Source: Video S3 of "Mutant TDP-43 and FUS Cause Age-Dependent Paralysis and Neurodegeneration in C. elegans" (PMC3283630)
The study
The authors made transgenic Caenorhabditis elegans that express full-length, untagged human TDP-43 or FUS, either wild type or carrying an ALS-linked mutation, in the 26 GABAergic motor neurons (unc-47 promoter). They test what these proteins do to the worms' movement and motor neurons.

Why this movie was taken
It belongs to a liquid culture motility assay. It shows worms with mutant FUS (S57Δ) at time 0 in liquid; companion movies show the same strain after 6 h, and other strains at both times. Age-synchronized young adults were placed in 96-well plates, nominally 20–30 worms in 20 µl per well, at 20°C. The view is a single panel through a stereomicroscope, in greyscale, with no fluorescent marker. The methods give a camera rate of 300 frames per second; the playback rate is not stated. No clock or scale bar is visible in the frames supplied.

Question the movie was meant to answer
How do young adult worms expressing mutant FUS move, if at all, at the start of liquid culture?

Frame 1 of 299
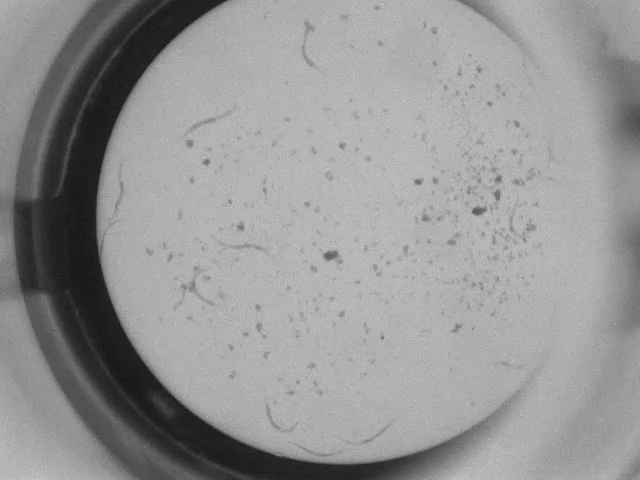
The young adult worms are suspended in liquid, where the motor circuit normally drives swimming: alternating dorsal and ventral C-shaped bends, at roughly two cycles per second in healthy adults in other studies. Cholinergic motor neurons contract body-wall muscle on one side and also excite GABAergic D-type neurons, which relax the opposite side. These DD and VD cells make up 19 of the 26 GABAergic neurons; the others serve mainly the head, defecation and sleep-like quiescence. Here all 26 are meant to express human FUS S57Δ, a mutant RNA-binding protein, while the cholinergic neurons and muscles carry no transgene. Swimming therefore tests whether inhibition still works in neurons carrying this protein; weakened inhibition could let both sides contract together, slowing or flattening the bends.

About a dozen worms are discernible, several near the well wall. Their postures differ: some hold a smooth C or hooked bend, while others form a shallow S or lie nearly straight. Muscle tone is thus unequal along or across many bodies, and the worms are not uniformly rigid or shortened. The mixture would fit animals caught at different phases of swimming, but paralysed worms can also rest curved, so one frame cannot establish movement. Later postures must decide.

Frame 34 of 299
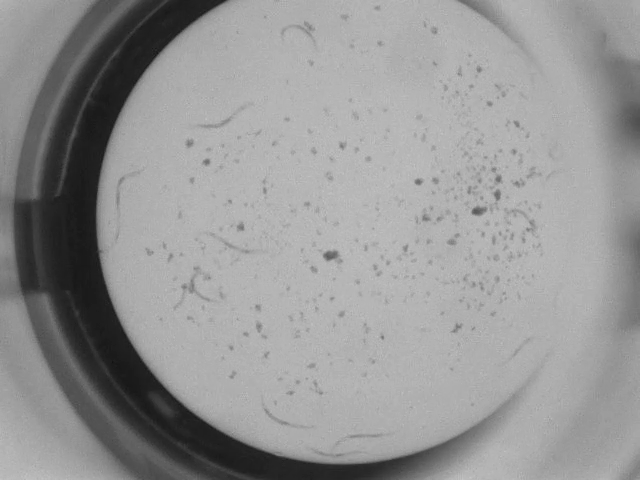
The mutant FUS worms are swimming, so the paralysis left open earlier is ruled out for most of those clearly seen. Body-wall muscle contracts on alternate sides: the worm at upper left passes from a shallow S to an arch, reverses its curve, arches again and reverses again, while the settled particles stay put, so currents are not bending it. The worms at the top and centre also repeatedly change curvature, out of step with one another, as expected if each circuit sets its own rhythm. The worm along the left wall changes more slowly, deepening a hook at one end.

The upper-left, centre and top worms each complete a cycle in about 14 frames. At 300 frames per second that would be implausibly fast, so the video was probably resampled; about 30 per second would give near two cycles per second.

Cholinergic drive and muscle clearly work, and no general shortening is evident. GABAergic inhibition is probably at least partly preserved. Worms lacking GABA transmission can also undulate, though at lower frequency in liquid (PMC7986531), so bending alone cannot prove it.

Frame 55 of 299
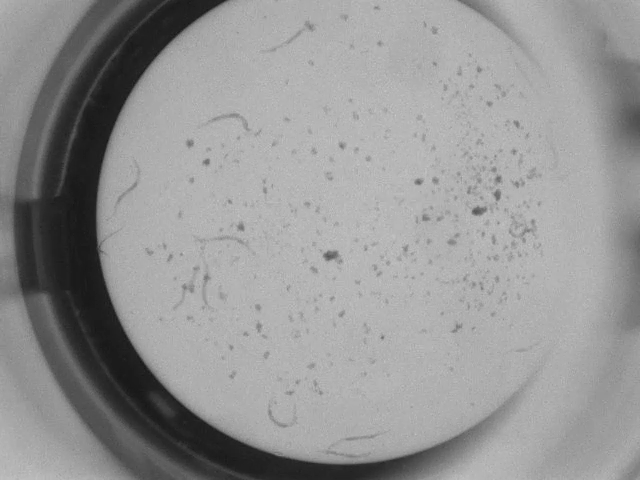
The upper-left worm's motor circuit is sending ordered waves along its body, not simply switching sides. Each bend appears as a hook at its right end, moves into an arch at midbody and gives way to the opposite curve before the hook returns. Bends run from head to tail in forward swimming, so that end is probably the head. The centre worm does the same from its left end. Both repeat in about 14 frames, so the rhythm is steady.

The worms are not uniform. The left-wall worm takes the whole interval to reverse the curve of its upper end, while the worm near the bottom wall deepens an open C into a U and holds it without reversing. The worm just below the centre one keeps a deep C against a clump of particles until about frame 50, longer than a swimming cycle, then unbends. Turns, pauses, contact with wall or particles, or weaker inhibition could each cause this; the movie cannot separate them. Since the fast swimmers are also meant to carry FUS S57Δ, the transgene does not abolish coordinated swimming at this time.

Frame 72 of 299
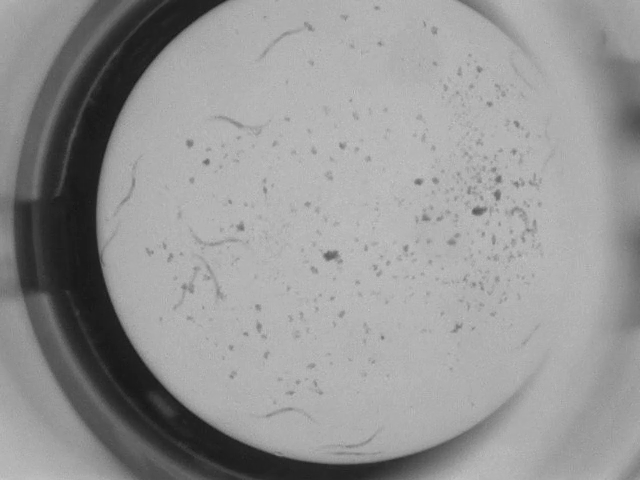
The worm near the bottom wall now releases its deep bend, so the held U I described last time was a temporary posture, probably a turn or pause, and not a lasting failure to relax. Its U widens, passes through a shallow wave and becomes an arch of opposite curvature within about 14 frames. Muscle on the contracted side must have relaxed while the other side shortened, as D-type inhibition would favour, although alternating cholinergic drive could contribute. A tightly curled worm among the particles also opens into a hooked arc.

The upper-left and centre worms each complete roughly another cycle, again in about 14 frames, so their rhythm is sustained. The top worm's bends instead become shallow for the whole interval, with a dense tip near frame 64; it may be rolling so that its bends point toward the viewer, or bending less. The worm just below the centre one folds into a hook and straightens, while the left-wall worm still changes only slowly.

Several mutant FUS animals can thus enter and leave deep bends. The slower worm shows variation between individuals, but without a control it cannot be called a FUS effect.

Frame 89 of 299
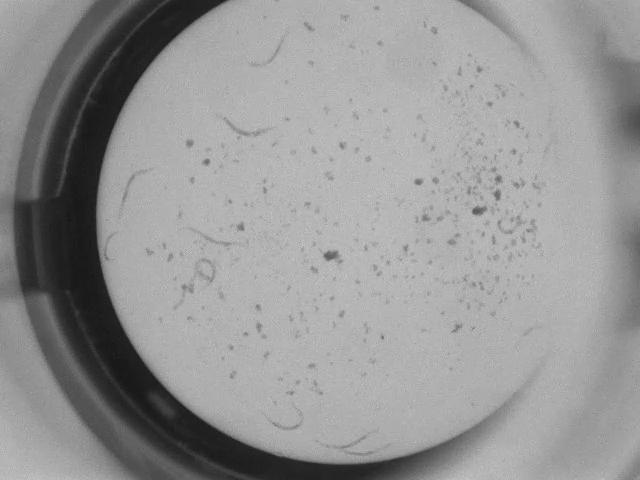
The worm just below the centre one is driving one side of its body into a sustained, deep contraction. Its shallow curve tightens into a hook, then closes into a ring within about ten frames and stays closed, while the centre worm next to it goes on undulating. Muscle along most of one side must be shortened and the opposite side relaxed, so this is not the simultaneous contraction expected if inhibition failed outright. It could be a sharp turn: in crawling worms, deep ventral turns involve regulated GABA release from D-type neurons. It could also be abnormal coiling; dorsal and ventral sides cannot be told apart here, and whether it uncoils will help.

The upper-left worm again repeats its posture after about 14 frames. The worm near the bottom wall reverses from an arch into another deep U, so it does alternate, but more slowly. The left-wall worm slowly hooks its upper end. Individuals carrying the same mutant FUS transgene thus continue to differ in rhythm and bend depth.

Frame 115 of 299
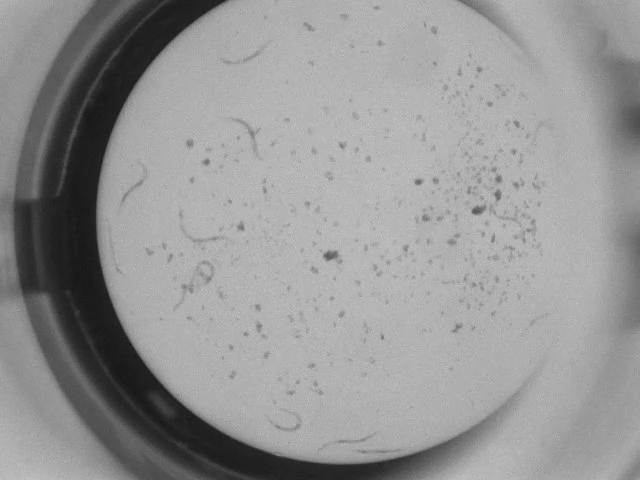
The worm below the centre one keeps its coil, maintaining contraction along one side while its neighbours complete almost two swimming cycles. The ring shifts only slightly and encloses a small clump of particles, so this is more sustained than a passing swimming bend. Prolonged one-sided cholinergic drive, too little inhibition of the contracted side, a long turn, or contact with the clump could hold it. The bottom-wall worm also stays in a deep U, tightening it further, whereas the coiled worm among the particles opens into a shallow wave.

The upper-left and centre worms repeat their postures every 14 to 15 frames, as before, while the top worm takes about 13. The fast swimmers thus keep a nearly common tempo. The left-wall worm finally reverses the bend at its upper end, taking about 26 frames, so alternation there is slow but not lost. Mutant FUS animals thus combine brisk swimming with held bends, but neither can be assigned to FUS without controls.

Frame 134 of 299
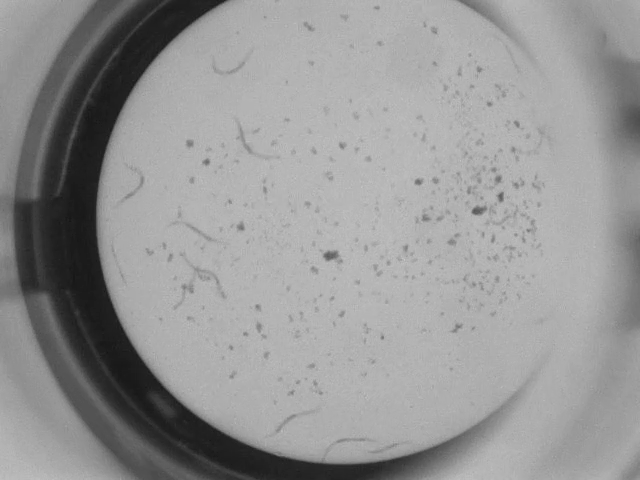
The worm below the centre one ends its long coil, so its motor circuit can still switch sides after sustained one-sided contraction. The ring, closed since about frame 82, stays shut until about 125, some three of its neighbours' swimming cycles, then loosens to a hook and becomes a shallow S within about eight frames. Elastic recoil of the cuticle could begin this opening, but the new opposite curve near one end suggests that muscle on the other side is contracting again. Ending cholinergic drive to the coiled side, helped by D-type GABA release, would probably permit this. A prolonged turn around the enclosed clump therefore fits better than fixed coiling, although slow release from weak inhibition remains possible.

The bottom-wall worm independently unfolds its U through a J into a shallow S. The centre and upper-left worms both still cycle in about 14 to 15 frames, and the top worm, shallowly bent around frame 120, is back in a deep U by 134. The left-wall worm keeps a slowly deepening hook. Deep bends in these mutant FUS animals are reversible, but rhythm remains uneven between individuals.

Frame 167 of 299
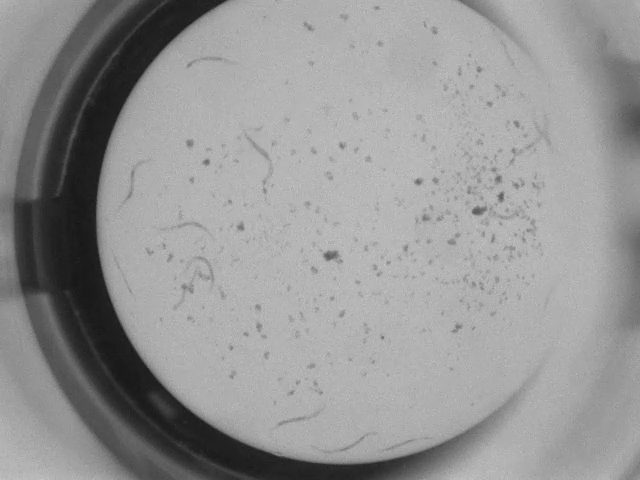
The worm that uncoiled does not return to steady swimming; its motor circuit commits again to one side. It passes from an S into an arch by about frame 151, then holds and slightly tightens that arch for the rest of the interval, while its neighbours complete about one cycle. Its release was therefore only a brief switch. Repeated turning or a bias in drive could explain this, as could weak GABAergic inhibition, and the nearby particles may also hinder it.

The left-wall worm behaves differently. Its upper bend moves down the body while an opposite bend forms behind it at the upper end, so ordered propagation persists although each reversal now takes about 40 frames. Its problem, if any, is tempo rather than relaxation. The bottom-wall worm passes through a J and an arch to a shallow S, again slowly.

The top, upper-left and centre worms keep cycling at roughly 13 to 15 frames, with no sign of fatigue. Mutant FUS animals still differ widely, and wall contact remains an alternative for the slow ones.

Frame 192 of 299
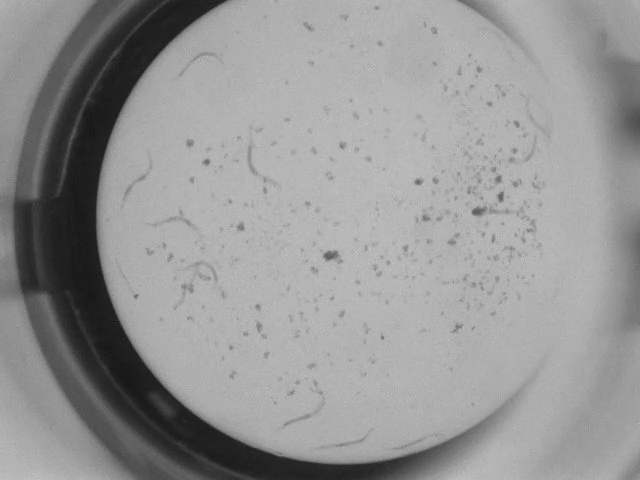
The top worm's bends almost disappear from view for part of this interval, yet its swimming probably continues. It looks straight over roughly frames 171–186, and its outline shrinks to about 60% of its usual length near 175, recovers, and shortens slightly again near 184 before a deep hook by 188 and an arch by 192. Simultaneous contraction of both sides, the "shrinker" response exaggerated in GABA-deficient worms, could look similar. A roll about the long axis fits better: a swimming bend seen edge-on would shorten the outline by about this much, twice per cycle, and recovery is rapid. A single view cannot decide.

The centre worm keeps a regular rhythm, repeating its arch about every 13 to 14 frames. The worm near the bottom wall deepens into a J, reverses to an arch and returns to a J in just over 20 frames, so its earlier slowness is partly episodic. The left-wall worm again needs nearly the whole interval to reverse its upper bend.

The uncoiled worm holds its arch until about 188, when one end begins to swing outward. Its one-sided drive may be easing, but this is not yet a full reversal.

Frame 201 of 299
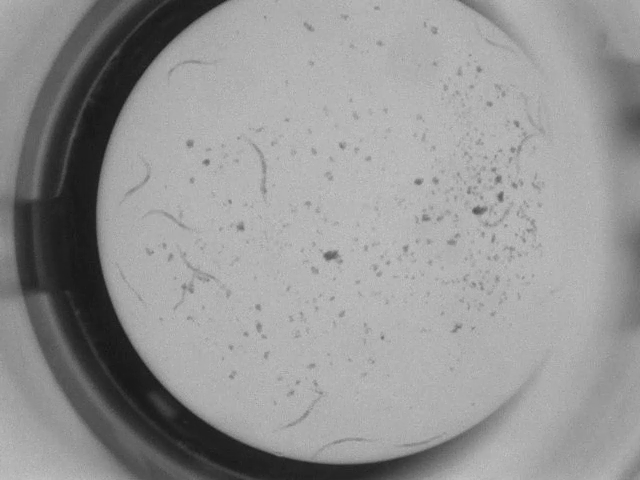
The worm that had held its arch after uncoiling finally switches sides, so the one-sided drive in its motor circuit does end. One end swings outward first, then the arch flattens along the body. By frame 201 the worm is a shallow S with the opposite curve at that end. Reversal spreading from one end suggests muscle actively recruited by a new wave, with the previously contracted side relaxing as D-type inhibition would favour; passive recoil could still contribute.

The top worm goes from arch to U and nearly back to an arch in about nine frames. Its bends start at its left end and travel along the body, making a lasting "shrinker" state unlikely, though the earlier straightening remains unproved as a roll. The centre worm reverses in about six frames, and the worm between these two, which is the former upper-left swimmer, in about eight, so both keep their usual half-cycle.

The left-wall worm only deepens its upper hook. Tempo, more than the ability to alternate, still separates these mutant FUS animals.

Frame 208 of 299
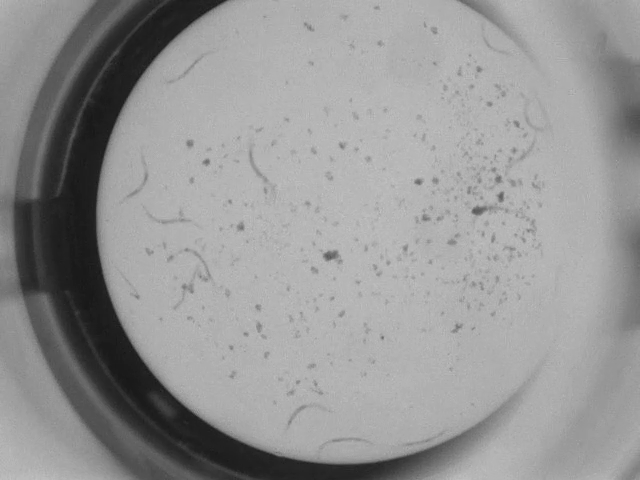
The worm that earlier coiled and held an arch is bending in turn again, so its long hold was a temporary motor state and not a fixed limit on relaxation. Its upper-left end hooks first, and the bend then spreads along the body, turning the shallow S into an arch within seven frames; its previous switch took far longer. Its last reversal also began at that end, which fits a new wave recruiting muscle in sequence while the opposite side relaxes. The new arch is on the same side as the earlier coil, so equal two-sided swimming is not yet shown.

Several other worms also reverse over these seven frames: the former centre worm, now just above the coiler, flips from an arch to a shallow U; the former upper-left worm, now nearer mid-well, passes through nearly straight to the opposite curve; and the worm among the dense particles turns from a U to an arch. These are the half-cycles of their steady 14-frame rhythm. The top worm deepens its hook, then opens into a shallow S. The left-wall worm only begins to unwind its upper hook.

D-type inhibition probably still supports these rapid switches despite FUS S57Δ, though alternating cholinergic drive could suffice.

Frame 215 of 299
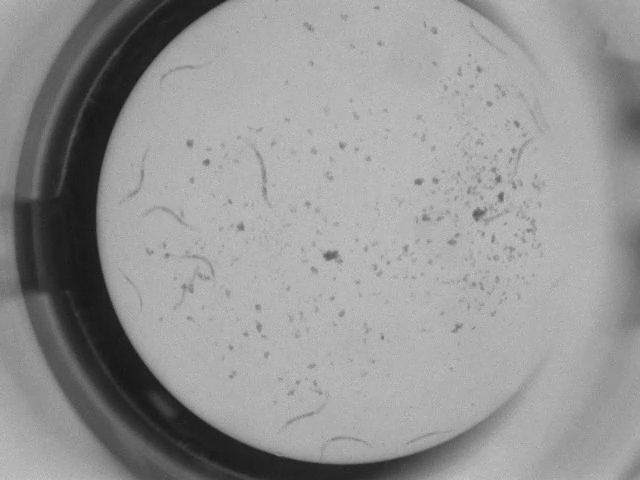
The swimming circuits of several worms complete the return half of the cycle just described. The worm above the formerly coiled one turns its shallow U back into an arch, so it has made a full cycle in about 14 frames. Its new bend starts at the left end, passes through an S by about frame 211 and then spreads along the body, as expected when muscle is recruited in sequence and not all at once. The top worm deepens into a U by 210–211, flattens, and bends the opposite way first at its left end. The large mid-well worm also reverses.

The formerly coiled worm moves its arch toward its lower-right end while the part behind straightens. Its wave is still propagating, so its recovery is more than a single switch, although the full reversal is not yet visible.

The left-wall worm's bend shifts slowly down the body as its upper end unwinds. Such ordered relaxation is compatible with working D-type inhibition but does not prove it.

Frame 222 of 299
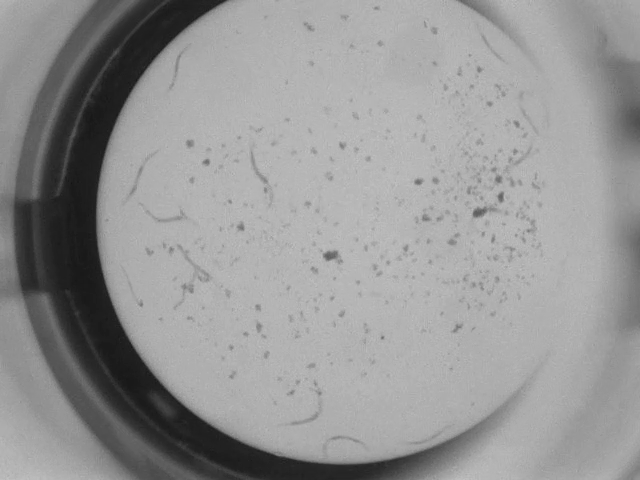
The swimming circuit sends a deep bend along the top worm and then releases it quickly. Its shallow arch tightens at the left end into a near-closed C by frame 219, then opens through an inverted J into a shallow S by 222. A deeply contracted side thus relaxes within about three frames, which argues against sluggish relaxation here. D-type inhibition probably helps, though elastic recoil could contribute.

The worm above the formerly coiled one flips from arch to shallow U, starting at its left end, so its rhythm persists. The large mid-well worm also reverses, and a counter-bend then appears at its lower end, marking where its next wave probably starts. The formerly coiled worm flattens its arch almost to a line, with only a small hook at its lower-right end; full reversal is still not visible.

The left-wall worm slowly bends its upper end toward mid-well, while another worm against the bottom wall barely changes its arch. Fast and slow motor states still coexist in this FUS S57Δ population.

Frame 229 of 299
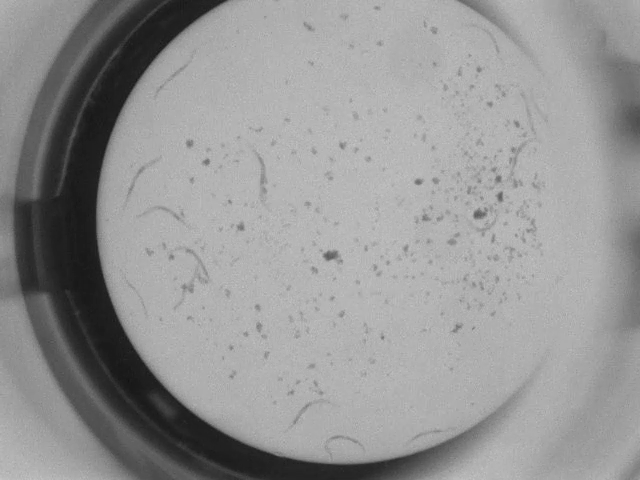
The mid-well worm's counter-bend, seen last time at its lower end, now grows and travels up the body, supporting that end as the wave's starting point. It spreads into an arc by about frame 225, and the lower end is already unbending by 229, so muscle is recruited and released in sequence. The worm above the formerly coiled one returns from shallow U to arch, again from its left end, completing another 14-frame cycle. The top worm swings into a deep opposite C by 225 and is almost straight four frames later. The bottom-wall worm reverses its J within the interval, faster than earlier.

The formerly coiled worm forms a new arch from its upper-left end, on the same side as before and without a clear full opposite bend. Its rhythm has restarted but is uneven between sides. Unequal drive, incomplete inhibition of the favoured side or obstruction by the adjoining particles could explain this; the movie cannot separate them. The left-wall worm only smooths its S into an arc.

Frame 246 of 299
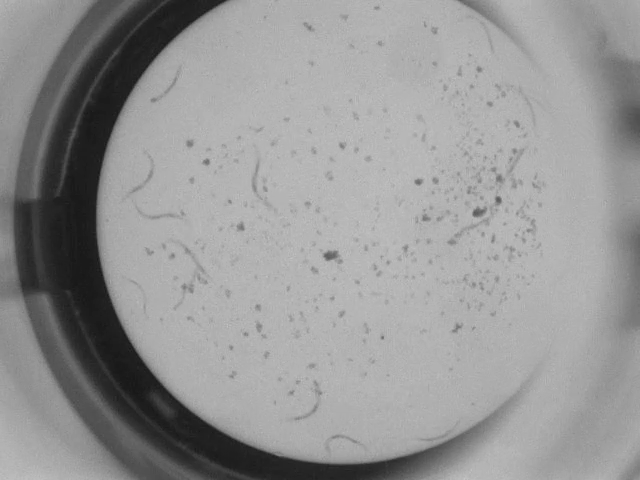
The top worm's swimming again almost vanishes from view, and this time the evidence favours a roll over a "shrinker" response. It looks straight until about frame 243, but its outline shortens by about a quarter near 232, 240 and 246, each time with one dense tip. These shortenings come about seven frames apart, half a swimming cycle, as expected if normal bends point alternately toward and away from the viewer. By 246 a shallow C is visible again. This is the fourth such spell, roughly 60 frames after the last, so the worm may be turning about its long axis steadily. Rhythmic contraction of both sides is less likely but not excluded.

The formerly coiled worm moves its deep bend to its lower-right end, passes through a shallow opposite curve near 241, and arches to its original side again by 246. Its rhythm thus persists with one side favoured, from unequal drive, incomplete inhibition or the adjoining particles.

The mid-well worm and the worm above the coiler keep cycling in 12–14 frames. The left-wall worm sends an opposite bend from its upper end toward midbody, slowly but in order. One bottom-wall worm still barely moves its arch.

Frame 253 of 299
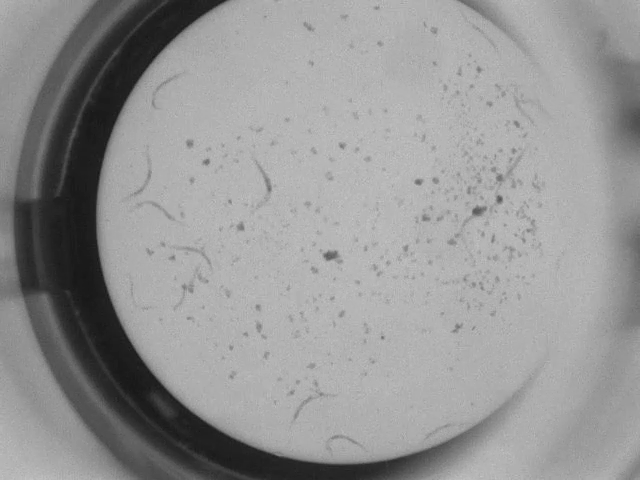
Most swimming circuits in view complete a half-cycle together by chance, each switching sides within these seven frames. The mid-well worm swings its lower end across first, and the new curve then takes over midbody, matching the leading end identified earlier. The worm above the coiler turns its shallow U into an arch from its left end, passing through an S. The top worm also reverses. The bottom-wall worm that was slow earlier flips its upper end within about two frames, and the rest of its body follows. Its contracted muscle can thus relax quickly, so its early slowness was probably a motor state.

The formerly coiled worm deepens its arch, then passes the bend toward its lower-right end as the part behind straightens. This is the favoured half of its cycle, and the opposite bend has not yet followed. The left-wall worm only shifts its bend down the body, and one bottom-wall worm holds its arch, perhaps pausing. GABAergic output could permit these rapid switches, but bending alone cannot show how much remains.

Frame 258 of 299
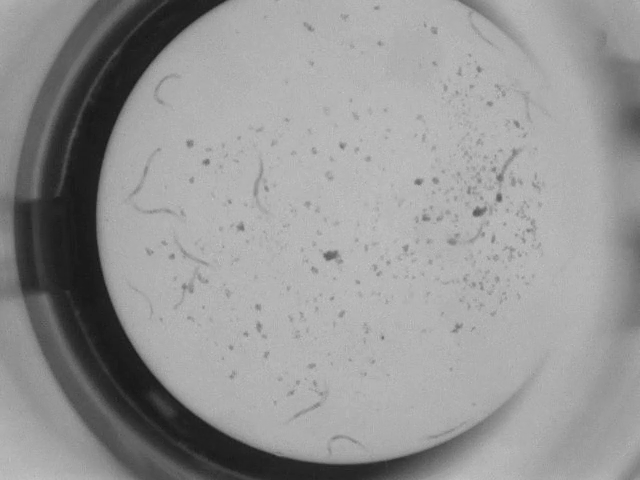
The worm that once coiled again contracts the side it favours less. Its arch flattens, its upper-left end swings across first, and by frame 256 much of the body holds a shallow opposite curve, which persists through 258. This bend is much shallower than those on its favoured side, so the bias is partial and the circuit does reach both sides. Its favoured side must have relaxed within about three frames, which D-type inhibition would probably assist, although falling cholinergic drive and recoil could contribute.

The mid-well worm and the worm above the coiler also reverse, the latter beginning again at its left end. The lively bottom-wall worm turns its arch into an opposite J, while the top worm deepens its C. The left-wall worm's upper end bends toward mid-well, leaving an S, so its slower wave continues. Its bottom-wall neighbour still holds an arch, perhaps pausing. Coordinated alternation thus persists in most of these FUS S57Δ animals.

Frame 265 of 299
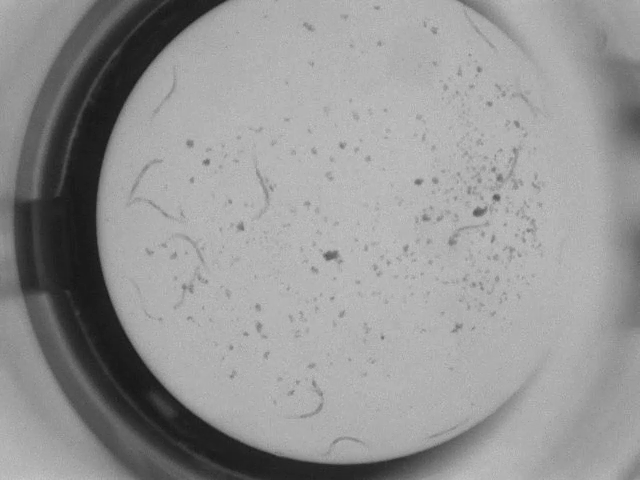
The formerly coiled worm now answers its opposite bend with a new arch on its original side, completing another two-sided swimming cycle. Its shallow curve straightens by about frame 261, then the upper-left end hooks first and the bend spreads toward midbody. It held a similar arch around frame 246, so this cycle took roughly 18 frames, slower than the worm just above it, which again turns from shallow U to arch at its usual pace. Sequential recruitment argues for renewed muscle drive; D-type inhibition probably helps the opposite side lengthen.

The top worm releases its deep C and curves the other way within about five frames. The mid-well worm swings its lower end across first, and the worm among the particles also reverses. The lively bottom-wall worm instead deepens its J into a C.

The left-wall worm smooths its S into an arc, as it did about 36 frames ago, suggesting a slow but recurring rhythm. Its bottom-wall neighbour only slightly relaxes one end of its arch.

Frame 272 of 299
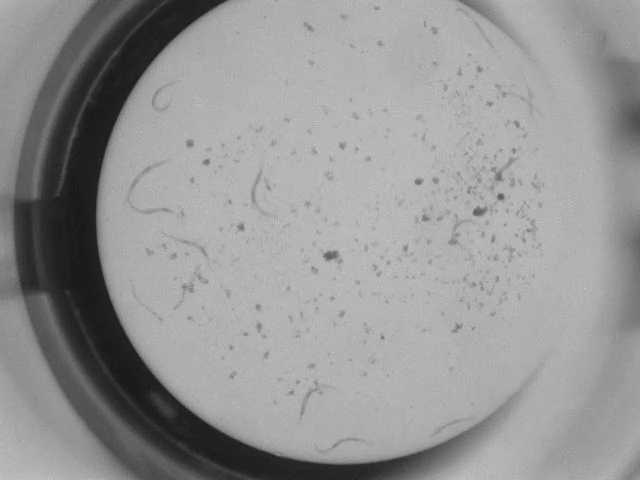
The bottom-wall worm that had held an arch for about 50 frames now begins to bend the other way, so its stillness looks like a pause and not a locked circuit. From about frame 269 its arch flattens and its left end develops an opposite curve, leaving a shallow S by 272. The contracted muscle there is relaxing, probably because cholinergic drive has shifted, with D-type inhibition assisting; recoil alone would less readily produce a counter-bend. The other worm on that wall also passes from nearly straight to a shallow arch.

The mid-well worm reverses from its lower end, the worm above the coiler flips from its left end, and the lively bottom worm switches from a C to the opposite curve largely between 267 and 269. The top worm tightens from a shallow S into a near-closed C. The formerly coiled worm passes its bend toward its lower-right end. Even the slowest FUS S57Δ animals thus retain some capacity to switch sides.

